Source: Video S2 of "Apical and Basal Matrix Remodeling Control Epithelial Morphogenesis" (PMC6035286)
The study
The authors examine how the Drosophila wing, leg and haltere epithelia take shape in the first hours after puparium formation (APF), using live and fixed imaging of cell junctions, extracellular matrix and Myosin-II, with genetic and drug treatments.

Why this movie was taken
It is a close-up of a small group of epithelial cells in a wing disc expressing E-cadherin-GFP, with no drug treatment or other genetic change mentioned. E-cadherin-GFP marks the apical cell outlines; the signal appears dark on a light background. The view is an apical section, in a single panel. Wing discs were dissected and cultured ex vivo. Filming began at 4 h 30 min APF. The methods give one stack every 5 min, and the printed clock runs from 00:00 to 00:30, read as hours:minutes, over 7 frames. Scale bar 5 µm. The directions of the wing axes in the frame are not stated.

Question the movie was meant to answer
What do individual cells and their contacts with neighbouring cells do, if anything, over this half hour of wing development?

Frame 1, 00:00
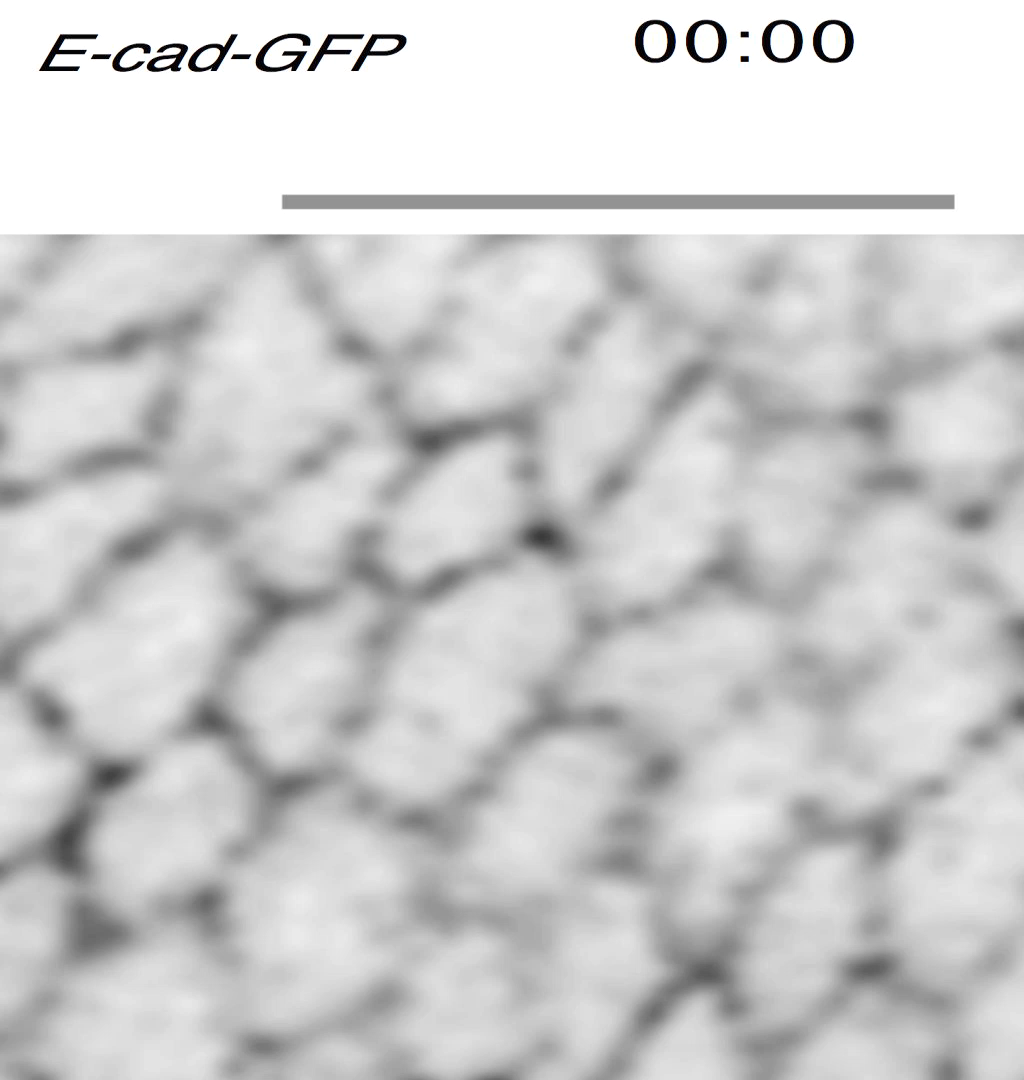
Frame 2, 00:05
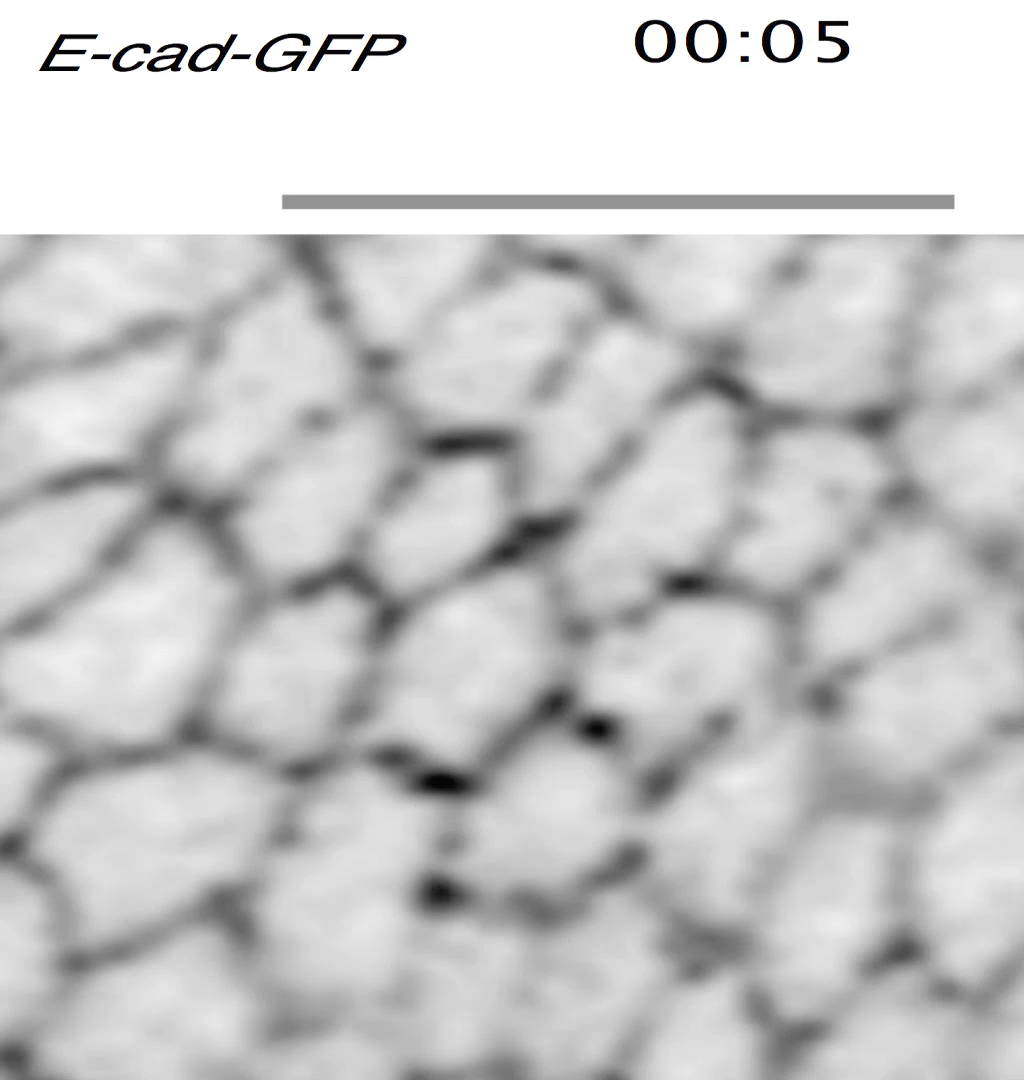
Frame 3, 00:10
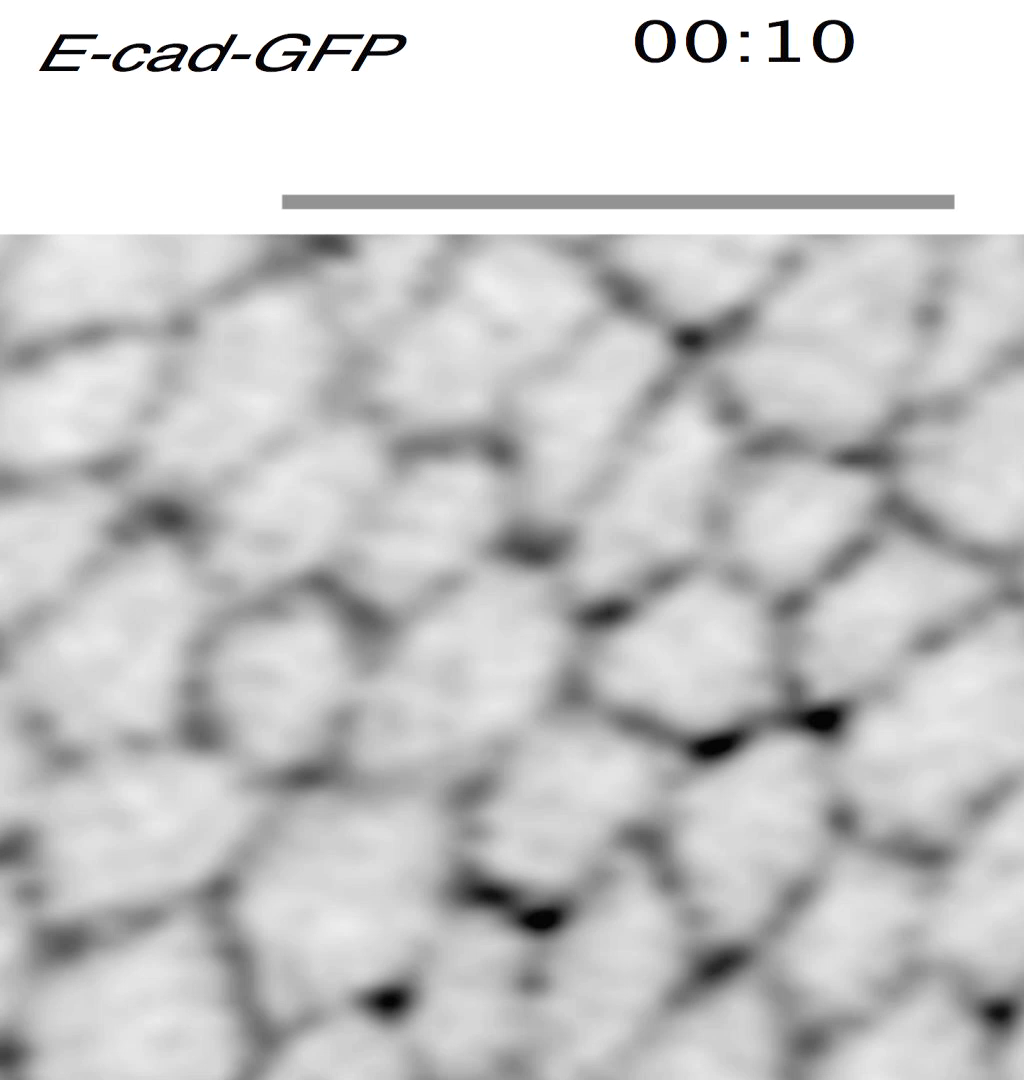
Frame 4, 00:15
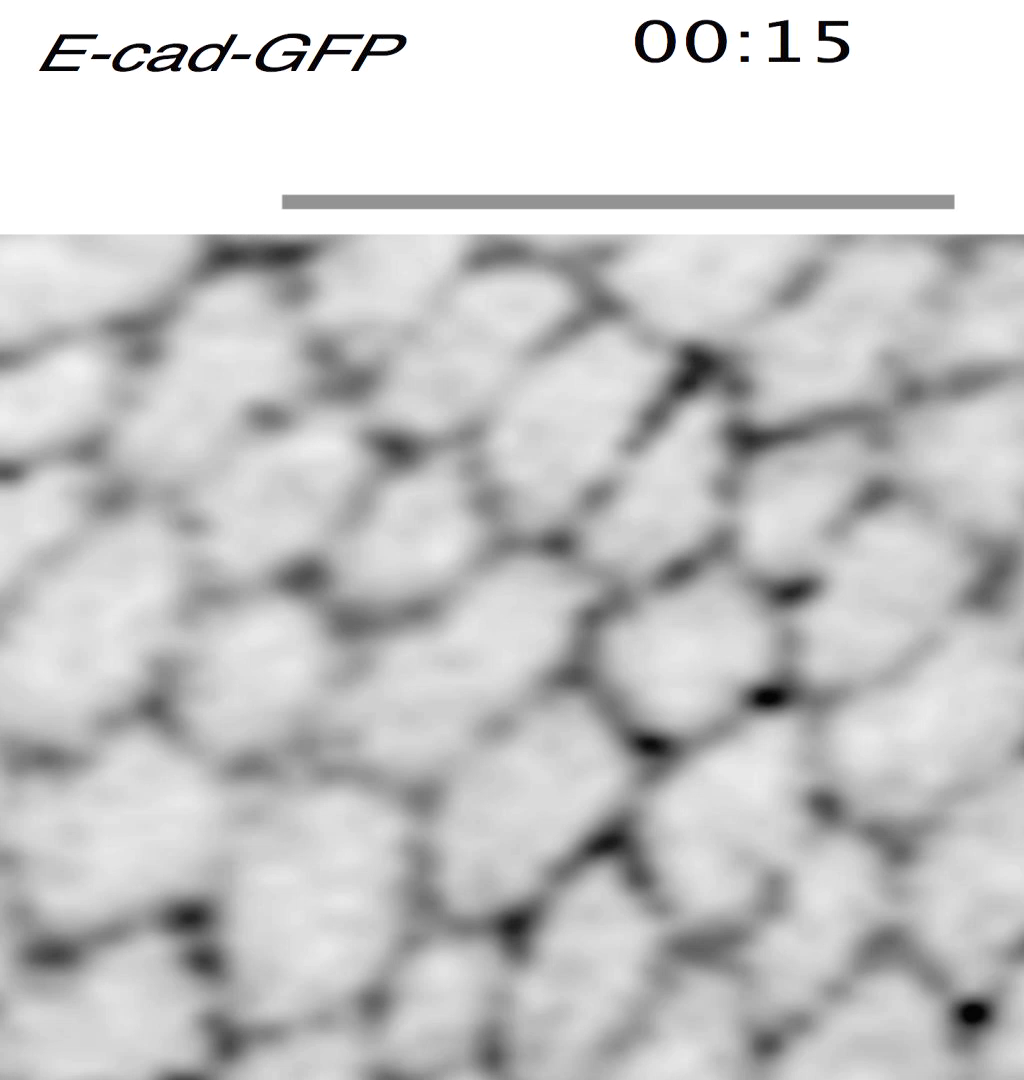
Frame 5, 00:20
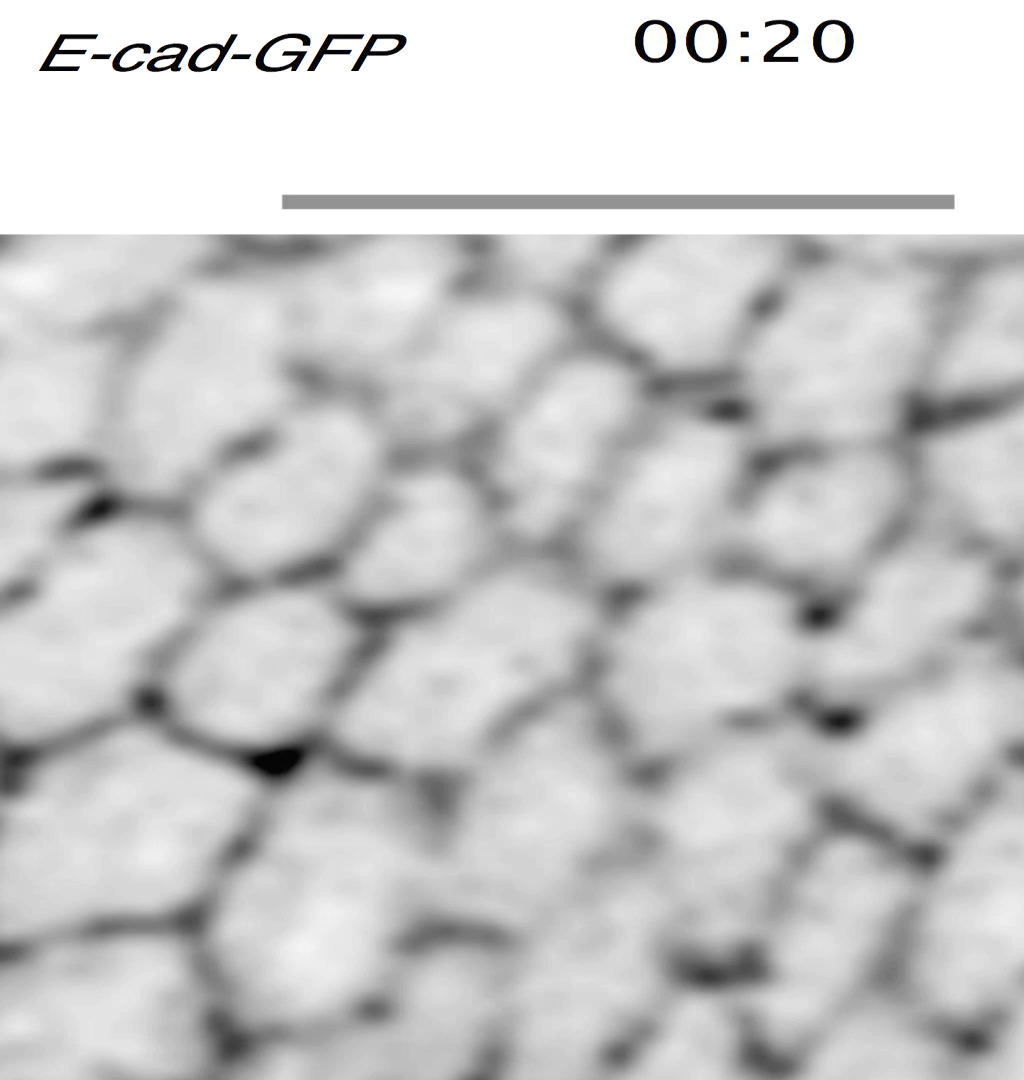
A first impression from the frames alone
Exchanges and shape change appear to act along the same axis: steep contacts shorten, shallow ones are gained, and apices become less elongated. Seen: the central and top gained contacts run within about 25° of each other, while the contacts that shorten are steep. Many apices start elongated along a steep oblique axis, and average elongation falls (about 2.0 to 1.7 in the earlier tracking) while the group spreads across the shallow axis. Inference: exchange and loss of the initial cell elongation may add up to one local convergent extension instead of cancelling, as if cells were relaxing an earlier stretch or being pulled across it. Few cells, drift and unknown wing axes limit this.

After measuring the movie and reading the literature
Wing cells round up and swap neighbours together
In half an hour 11 of 12 tracked fly wing cells change shape along one direction, the patch lengthens in that direction and one new crosswise contact forms, a small view of the two-part elongation the authors measured across whole wings.

What the movie does not show comes first. The strain share of neighbour exchange is not resolved (interval includes zero at all four frame pairs). Only one of the two gained contacts could be confirmed, and its steep partner was already almost closed at the first frame. The wing axes are unmarked and no cause can be tested.

What holds is the shape change and its direction. The movie is displayed too wide; matching it to Fig 3D, which shows the same cells, gives a stretch of about 1.3-1.4. After approximate correction, mean aspect ratio of twelve tracked cells falls from 2.04 to 1.71. In 11 of 12 cells shape changes along the axis in which the patch stretches, with any correction and from either starting frame; the simpler count of falling aspect ratios is 10-12 of 12 corrected but only 7-9 of 12 uncorrected. Cell centres spread by a log stretch of about 0.20 on the shallow axis and narrow by about 0.07 on the steep one. One shallow contact is gained, green to brown in the authors' colours. Of persisting contacts, 7 of 11 steep ones shorten and 5 of 8 shallow ones lengthen, which rounding alone could give.

Shape change takes up 0.103 of 0.137 of the shear. The remainder has the sign expected of exchange, but twelve cells cannot establish it. Surface flattening may add to the stretch, though it cannot make a contact.

Field-average elongation falls in 2 of 3 other convergent-extension movies measured; the third, mmc7, gave no steady fall with an unstable segmentation. It changes little in what I take to be the expansion movie.

The source paper reports the inference on whole wings. Cells begin elongated front to back and become nearly isotropic by 5 h (Fig 3G, S2E). Junctions mostly shrink in the direction of wing contraction, with some opposite events (Fig S2A). Rearrangements give about half of the change in wing anisotropy and shape change the other half (Fig S2G). The text says elongation relies on both. The decomposition the first reader asked for was thus done there, from fixed wings. Related decompositions exist for eversion (PMC11637009) and for later pupal wings, where the two parts first oppose each other (PMC4574473).

Whether cells relax a stored stretch, contract actively or are pulled stays open here; the authors favour polarised Myosin-II (Fig 4). The inference is right at wing scale on the authors' data, weakly tested in this patch, and not new.

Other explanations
1. Cell rounding only in this patch, exchange incidental. For: shape accounts for about 64-75% of strain and the remainder CI includes zero. Against: one contact is gained in the expected direction, and whole-wing data show an exchange share. About 30% for this patch; does not contradict the wing-scale explanation.
2. Tilt or flattening of the apical surface. For: area rises about 12% and most strain is one-sided stretch. Against: flattening about one axis predicts no narrowing on the other; the steep axis narrows with a CI just excluding zero after correction, but not in the uncorrected frame 1 to 7 version. Tilt cannot create a contact. About 10% as main cause; a partial contribution is plausible.
3. Blurrier frame 1 (contrast 26.5 against 32-35). For: the effect shrinks from frame 2 (shape 0.103 to 0.075). Against: it remains, 11 of 12 cells. About 5%.
4. Display stretch. Real, and it alters aspect ratios and how many fall (7-9 of 12 uncorrected), but it is constant in time and the oriented change stays 11 of 12. About 2%.
5. External pull from hinge or margin. Cannot be tested here; the paper favours polarised Myosin-II and reports that a Rok inhibitor abolishes elongation.

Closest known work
PMC6035286 (source, nearest; opened): same claim on whole wings with known axes; here 12 cells and 1 gained contact. Nothing is left as new.
PMC11637009 (opened in part): wing pouch eversion to 6 h APF; cell area, elongation and rearrangement strains separated, rearrangements the major contributor, tangential elongation relaxes between 4 and 6 h. Differs in 3D framing and use of snapshots.
PMC4574473 (opened in part): later pupal wing (16-32 h); exchange and shape parts first oppose each other, later exchanges turn to the long axis while cells relax. Same framework, later stage.
PMC7617321 (abstract opening only): Fat-Dachsous and hinge contraction orient cell behaviours.

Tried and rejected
Automatic watershed over-split cells, so labels were merged by hand for 12 cells. Display stretch as the cause: rejected. Dropping one doubtful cell: shear 0.151 at 162 degrees. Top gained contact: looked at in a zoom and left unscored. mmc7 as a larger-field test: segmentation unstable, no steady fall. Contact angles from short masks are noisy. Scale bars disagree between movie and Fig 3D, so no absolute lengths are used.

